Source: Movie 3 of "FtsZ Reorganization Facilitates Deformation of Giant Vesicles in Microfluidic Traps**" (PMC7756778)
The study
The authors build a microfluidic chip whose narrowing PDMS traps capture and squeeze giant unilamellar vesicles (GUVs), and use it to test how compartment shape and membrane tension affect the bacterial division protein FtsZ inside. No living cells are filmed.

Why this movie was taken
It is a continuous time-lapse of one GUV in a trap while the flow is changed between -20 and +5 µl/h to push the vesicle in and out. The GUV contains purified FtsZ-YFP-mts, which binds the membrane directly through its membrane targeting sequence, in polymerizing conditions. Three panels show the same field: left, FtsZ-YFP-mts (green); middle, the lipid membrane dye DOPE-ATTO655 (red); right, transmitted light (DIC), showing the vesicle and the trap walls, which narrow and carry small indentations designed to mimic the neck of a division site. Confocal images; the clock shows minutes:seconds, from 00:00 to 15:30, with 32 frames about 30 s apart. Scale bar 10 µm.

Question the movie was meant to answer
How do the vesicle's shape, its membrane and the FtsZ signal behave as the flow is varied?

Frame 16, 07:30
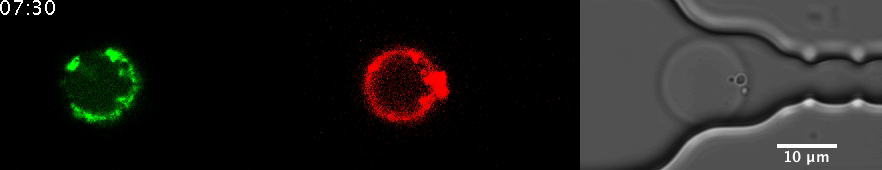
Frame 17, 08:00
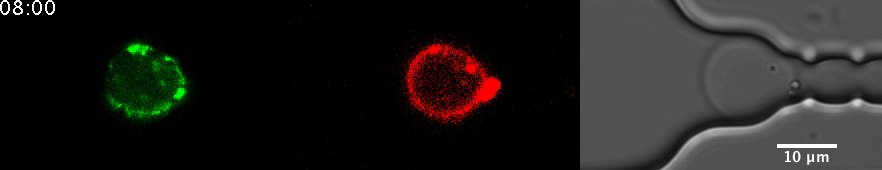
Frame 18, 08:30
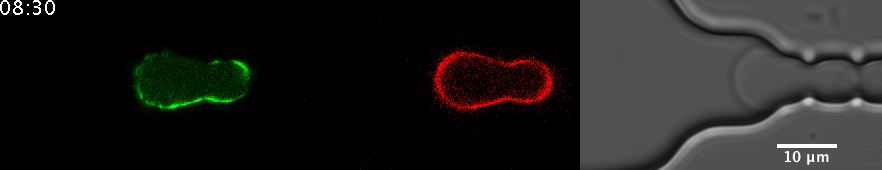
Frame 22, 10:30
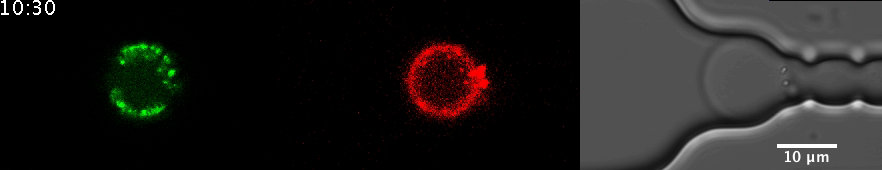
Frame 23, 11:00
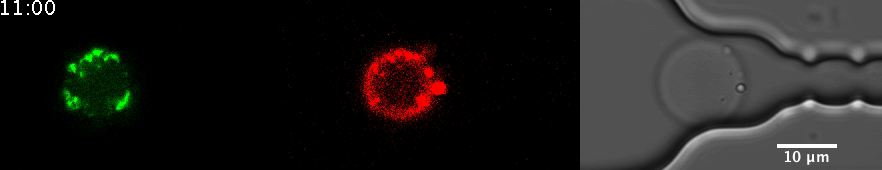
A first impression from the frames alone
FtsZ breaks into regularly spaced beads while the vesicle is still fully stretched, before it recoils. Seen: a nearly continuous FtsZ line at 08:30 becomes beads about 1-1.5 µm apart by 09:30, while length (about 19 µm) and the smooth lipid outline are unchanged. Nose shortening (10:00) and recoil (10:30) come later. Inference: beading does not wait for gross rounding. Either FtsZ bundles or curls spontaneously with a characteristic spacing, or it responds to a tension drop too small to alter shape. In the second case FtsZ would report falling tension before shape does. The 13:30 beading has the same order, but a shifted section weakens it.

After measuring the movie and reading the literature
FtsZ beading coincides with a focus shift
In one squeezed vesicle, a line of the bacterial protein FtsZ turned lumpy before the vesicle sprang back, but the focus drifted in the same minute, so the lumps may simply be FtsZ hoops, already known from the paper, cut by a moving optical slice.

The question was whether FtsZ breaks into regular beads while a vesicle is still fully stretched, which would mean the filaments sense a tension drop before shape changes. The deciding tests, a z-stack and a tension readout, do not exist for this movie.

The lumpiness is real, in one vesicle and one hold. From 08:30 to 10:00 the fluctuation of the FtsZ line rises from 0.14 to 0.22 while the lipid line shows no matching pattern. Recoil appears at 10:30. Other details fail. The line is uneven from the start, spacing is about 2 µm until 09:30 and 1.3 µm only at 10:00, and its scatter is that of random peaks. Length holds near 20-21 µm, but the rear bulb narrows and the lipid outline blurs.

A stationary wall region changes appearance in step with the beading. Across 20 stretched frames it tracks lipid blur (0.87) and beading (0.61); within holds the pooled correlation with beading is 0.74 (p 0.0015). A wall does not sense membrane tension, so a moving optical section is my leading account, at about 50%. The paper shows crosswise FtsZ filaments in stretched vesicles, and a slice cutting such hoops would give a dotted rim. That last step is inference.

Several results go against focus as the whole story. At matched wall focus, this hold is more beaded than the other holds in 4 of 4 pairs. Focus and time to release are strongly linked (r -0.77), and time to release also tracks beading (r -0.55, p 0.03), so they cannot be separated. Beading rises from first to last frame in 3 of 4 holds. Upper-wall measures agree in hold 3 but not in holds 1 and 4. A real change is therefore possible. One version is already the paper's: filaments re-forming as crosswise hoops about 1.4 minutes after entry. The other is early ring formation as tension falls, about 15%.

Other material does not rescue the early-sensor reading. Clear beading before shortening was seen in 0 of 2 other movies. Movie 2 fragments while elongated, but after retraction has begun; Movie 1 is striped while stretched. Fig S9's two elongated mid-planes are smooth. The nearest papers opened tie low tension to FtsZ rings or cones, and only the order of events would be new.

I accept the lumpiness, reject the demonstrated regularity and unchanged outline, and do not accept the tension-sensor inference.

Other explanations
1. Real rearrangement into crosswise hoops after entry (about 25%), the paper's own account. For: rings-to-filaments takes about 1.4 min after trapping (Fig S8a); matched-focus pairs leave room for a real change. Against: simultaneous focus change; bead index versus time since entry is weak (rho 0.35, p 0.20, n 15).
2. Early filament-to-ring change from falling tension (about 15%). For: beading rises towards release in 3 of 4 holds (r -0.55, p 0.03), perimeter falls about 4% by frame 21, and Movie 2 fragments while still elongated. Against: partial correlation with time to release drops to -0.41; Movie 2 had already retracted; outline broadening follows wall focus (0.87); no lipid bumps at bead positions; flow per frame unknown.
3. Spontaneous clustering with a preferred spacing (about 5%). Against: spacing scatter equals random peaks and the mean is not constant.
4. Noise or saturation only, or another cause (about 5%). Against: modulation rises 1.6-fold with little saturation.

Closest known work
Nearest: PMC7756778 (source, opened). Same construct, trap and filament-ring change with release; already shows crosswise filaments when stretched. Left over as new: only the order, beading before gross shortening, seen in one vesicle and confounded by focus.
PMC8175707 (opened, passages): FtsZ-YFP-mts outside GUVs; no clear deformation when tense, cones after deflation, coils on pulled tubes. Same link to low tension; no stretched-vesicle time course.
PMC7527988 (opened, but the passage search matched nothing; judged on abstract): FtsA-FtsZ rings constrict liposomes; no trap.
PMC5979038 (abstract only): FtsZ-YFP-mts rings on flat membranes depend on density. PMC6345803 (abstract only): septins make periodic spikes on GUVs.

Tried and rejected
A check's contour measure mixed membrane and background; replaced by checks. Rear-edge searches in checks locked onto the trap wall; replaced by checks. DIC ring fits in a check are contaminated by walls for several frames, late red fits are poor, and mask diameters in a check include lipid blobs; none is relied on. Upper-wall components mainly drift one way, and their within-hold correlations with beading change sign (hold 1 -0.3, hold 4 -0.5), which counts against a simple focus account. Choosing the lower-left wall was made after seeing this family of measures. Focus as sole cause: not supported, 4 of 4 matched pairs differ. Searches found no report of pre-recoil beading.

